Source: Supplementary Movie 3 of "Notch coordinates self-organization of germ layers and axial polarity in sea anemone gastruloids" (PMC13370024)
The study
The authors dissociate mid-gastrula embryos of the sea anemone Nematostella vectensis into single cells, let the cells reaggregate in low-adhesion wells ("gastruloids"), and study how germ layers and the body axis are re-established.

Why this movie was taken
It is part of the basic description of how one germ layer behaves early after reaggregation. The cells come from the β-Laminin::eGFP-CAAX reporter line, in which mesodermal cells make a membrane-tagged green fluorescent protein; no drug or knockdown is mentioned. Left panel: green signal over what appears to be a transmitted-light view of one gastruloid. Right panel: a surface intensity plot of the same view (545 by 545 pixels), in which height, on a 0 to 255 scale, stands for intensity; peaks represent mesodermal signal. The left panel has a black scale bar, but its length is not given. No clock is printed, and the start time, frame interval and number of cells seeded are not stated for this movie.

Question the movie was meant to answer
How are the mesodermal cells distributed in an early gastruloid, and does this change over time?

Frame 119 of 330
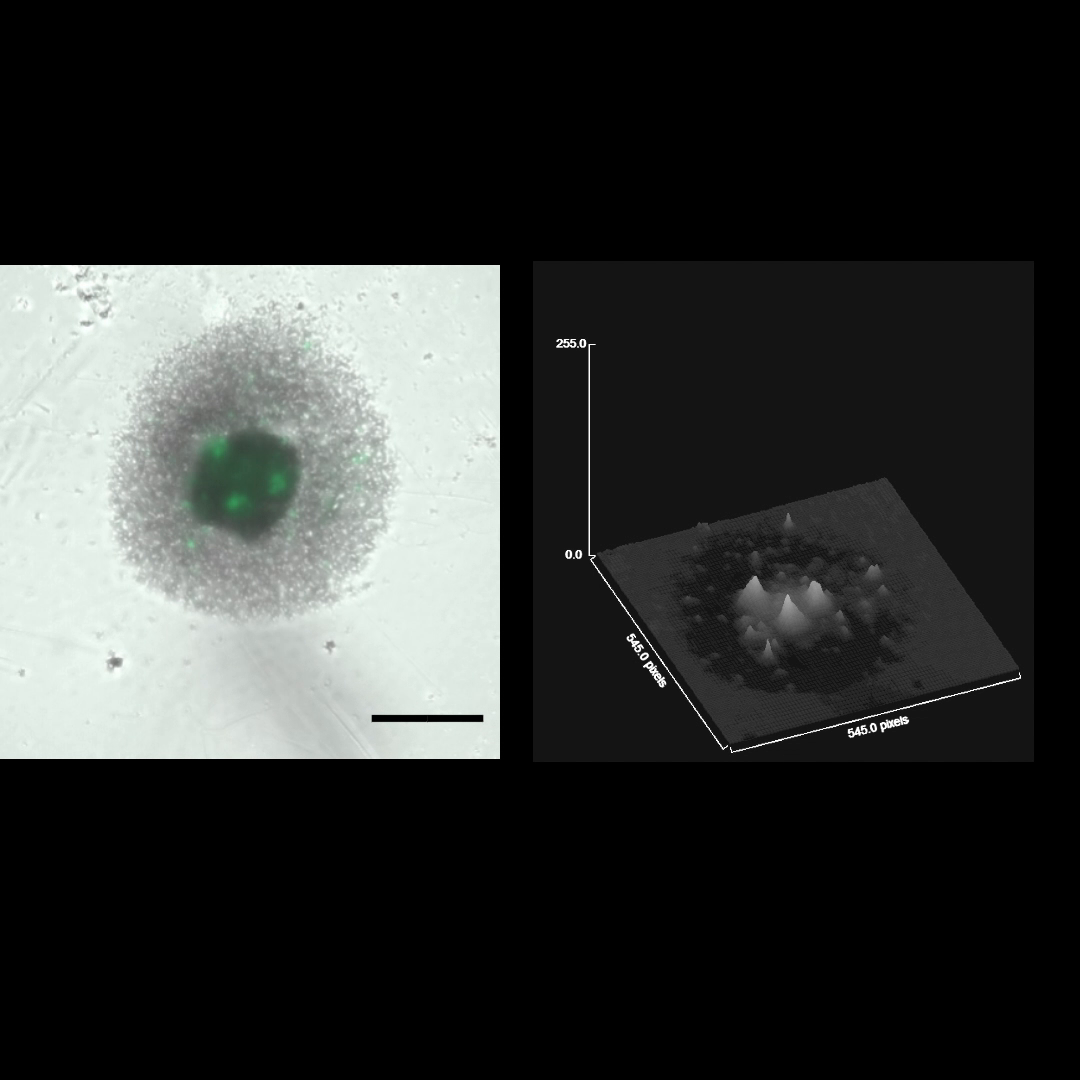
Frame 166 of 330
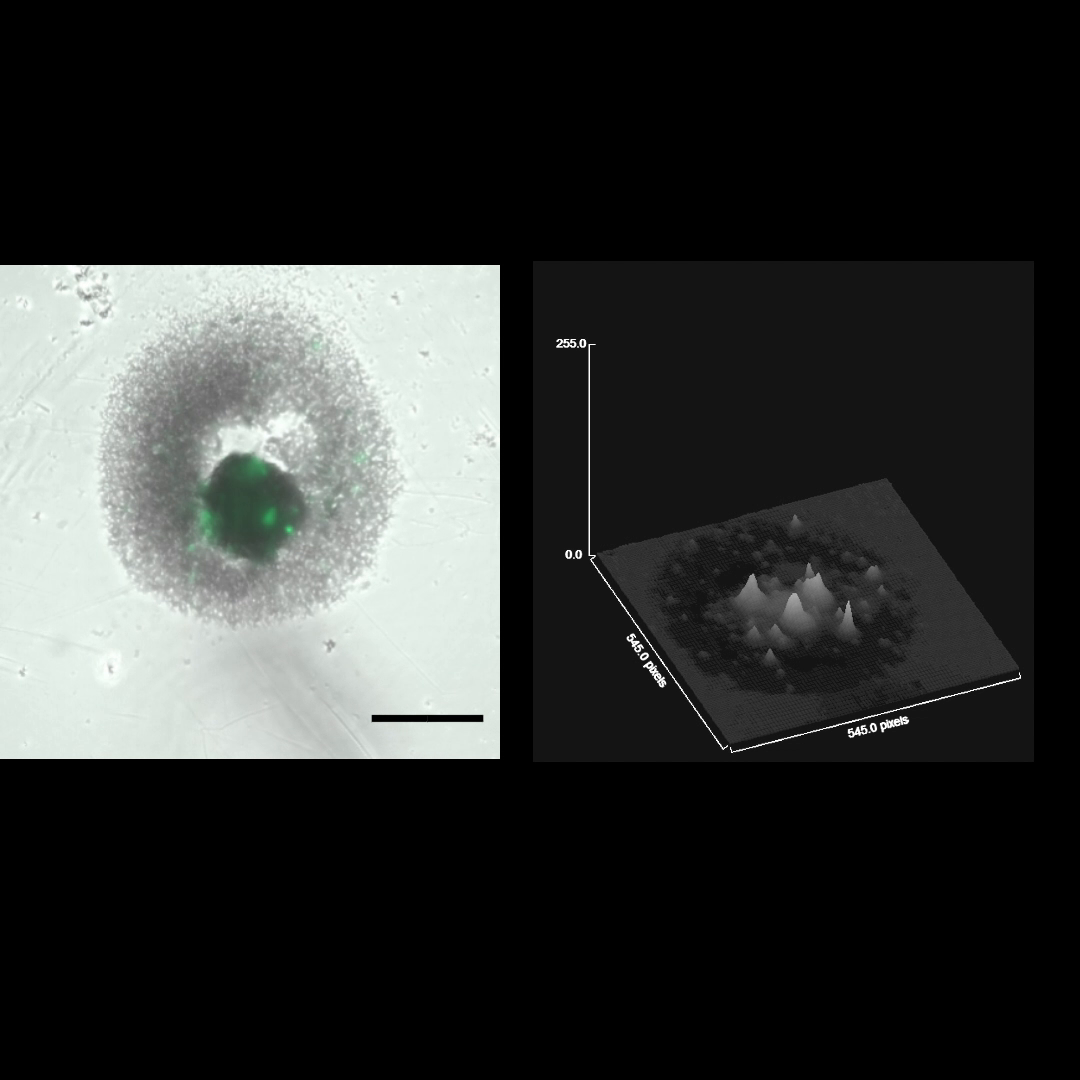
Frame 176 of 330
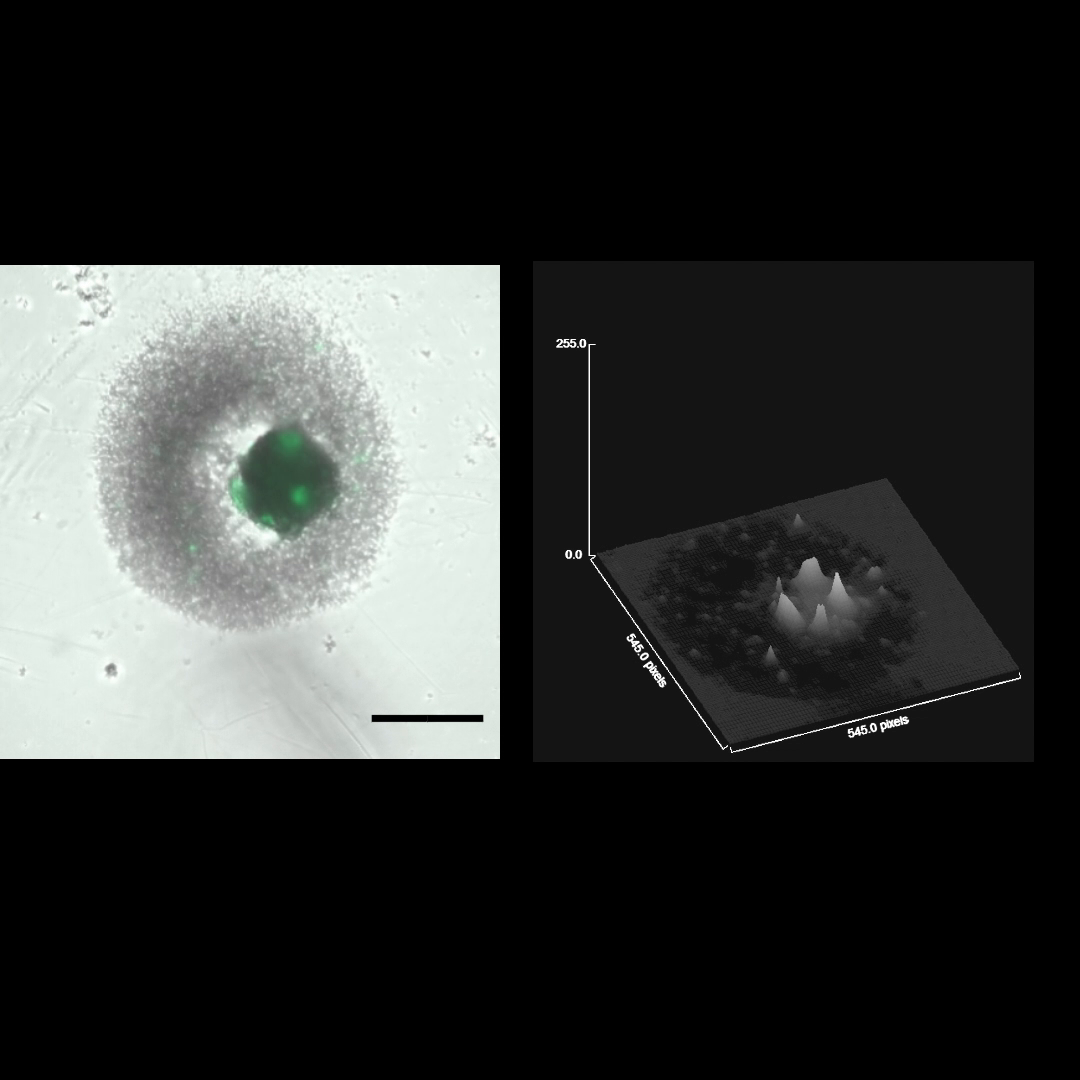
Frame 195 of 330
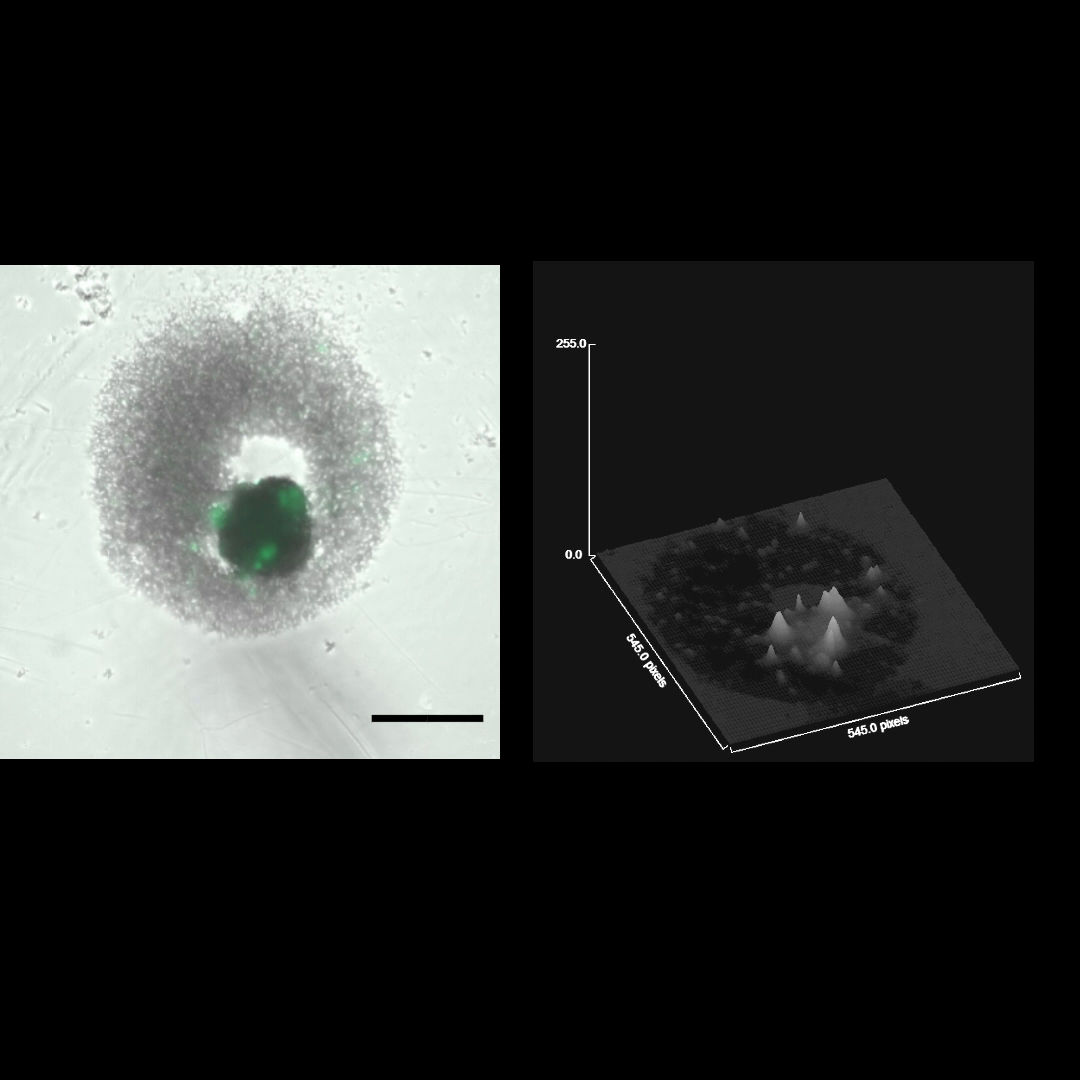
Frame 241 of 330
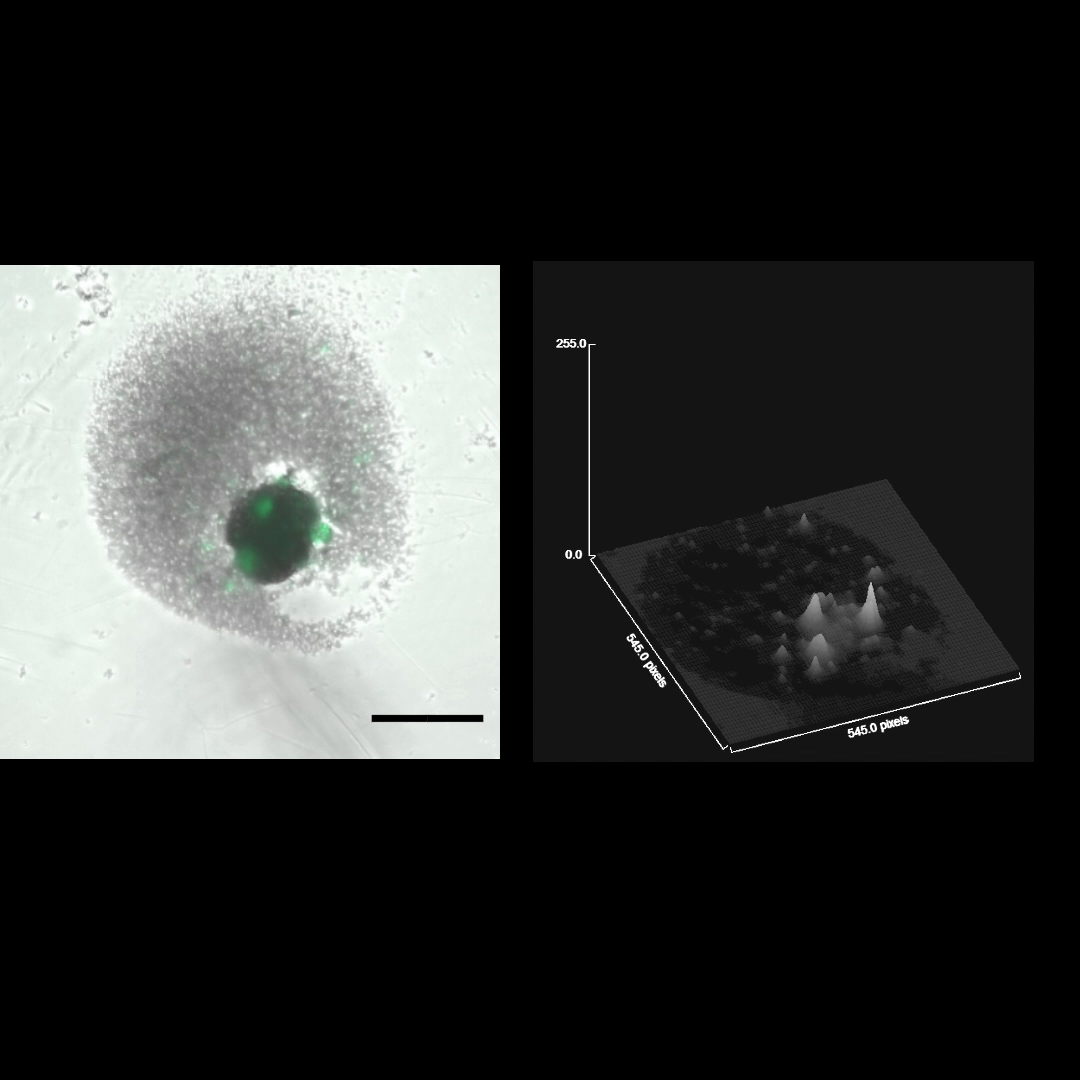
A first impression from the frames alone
Mesodermal islands move apart while the body shrinks, then lock at fixed spacing. The notes say the islands largely keep their spacing, but following them across the contact sheets suggests two phases. Between about frames 119 and 166-176, all three projected inter-island distances rise, by roughly a tenth to a quarter. The closest pair (right and lower at frame 119) separates most, although the mass is getting smaller. From about frame 176 to 317, through large turns, the distances are nearly constant. Passive compaction would bring the islands together. Divergence followed by locking could mean that islands are carried outward to the surface, that non-mesodermal cells insert between them, or that the tissue changes from fluid-like to solid-like. The main alternative is a tilt that reduces foreshortening of the triangle. These are estimates by eye from compressed images.

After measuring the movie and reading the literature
Mesoderm islands spread outward, then slow down
In one sea anemone gastruloid, three clumps of mesoderm cells really do move apart while the dark cell ball shrinks, which fits the movement to the surface that the paper already describes from this movie; afterwards they keep drifting slowly rather than locking in place.

The first reader saw three mesodermal islands move apart as the gastruloid shrank, then hold a fixed spacing. The decisive test, true 3D distances, cannot be run: this is one projection of one gastruloid. What can be tested supports the spreading and weakens the lock.

I tracked the islands through the 35 distinct images. Identities are secure from frame 110, even across turns of 66 and 113 degrees. From frame 119 to 176 all three distances grow, by 9, 12 and 18 %, while body diameter falls from 102 to 90 pixels.

Tilt was the main worry. A rigid triangle seen at two tilts cannot appear to expand in every direction. Yet 54 of 54 comparisons of early images (110-129) with later ones (157-317) show this, against 0-14 % within late windows. These pairs share images, so they are not independent. The 119-176 window alone is weak: the smallest stretch is about 5 %. From 138 to 176 two of three distances are flat, so that stretch could be tilt.

The timing also needs correcting. Spreading is under way by frame 100-119 and slows about sixfold near frame 143. It does not lock at 176: 21 of 21 comparisons of 157-176 with 261-317 still show expansion. After about 185 the triangle is nearly constant in pixels, but relative to the body the mean spacing still rises, from 0.71 at frame 176 to 0.83 at 317.

What does it mean? Seen: all three islands move outward relative to the outline, and the rim's share of bright signal rises in 6 of 6 analysis settings, though how low it starts depends on the background method. Two islands end as bumps on the outline. The best reading is that islands are carried outward to the surface. Untested: the force, tissue fluidity, insertion of other cells, and rounding of a flat pellet, which could move islands similarly.

The source paper says this already. It cites this movie for mesodermal cells migrating or being pushed to the periphery, counts about three clusters (Fig. S2) and draws them in Fig. 7. I found no inter-cluster distances. Movie 2 goes against a general rule: 0 of 6 frame pairs show expansion in all directions, and its clusters later ingress or separate.

Outward sorting is also known in mouse ES cell mixtures (PMC7788919). What is left as new is a set of spacing numbers for one gastruloid, and a weak hint that islands fuse before reaching the rim.

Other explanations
1. Tilt alone: excluded for early versus late by 54 of 54 pairs, but it can account for frames 138-176, and the body turns a lot. About 5 % as sole cause of the whole change.
2. Pellet rounding: islands on the flat underside carried to the sides as a disc becomes a ball. Needs z data; not tested. About 15 %.
3. Receding edge: the dark body shrinks while the loose-cell halo grows (halo+body equivalent diameter 250 -> about 360 px). Explains outward position relative to the edge, not larger absolute distances. Contributor; about 5 % as main cause.
4. Fusion and shape change shifting centroids: bright local peaks fall from 24 to 8 by frame 119, then stay mostly at 7-9; so it matters early, less later. About 10 %.
5. Fluid-to-solid change: not testable here, and the lock it would explain is only a slowdown.
6. Unlabelled cells inserting between islands: not visible here; untested, and not exclusive of outward movement.

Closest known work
PMC13370024 (source; opened): same movie, same outward movement and about three clusters; lacks distances and timing. PMC7788919 (opened, passages): in mouse ES cell mixtures the more adhesive cells can sort to the periphery, a known kind of outward sorting; differs in cell type and in ending as an enveloping layer. PMC9033300 (opened, passages): in mouse gastruloids E-cadherin islands flow toward the tip and coalesce; same collective island movement, but islands join rather than spread apart. PMC12381260 seen as abstract only. Kirillova et al. 2018, cited by the source, was searched for and not found, so not checked. Left as new: only the spacing numbers for one gastruloid.

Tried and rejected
Back-projecting islands onto a sphere: islands outside the outline break the assumption; not used. Tracking before frame 100: ambiguous pair merging. Total brightness: affected by background and a display jump between frames 251 and 261. My first claim that early rim signal is near zero: it did not survive a local background, and only the rise is kept. Movie 2 as a replicate: came out against. Conversion to hours or micrometres: no clock or bar length found for Movie 3.

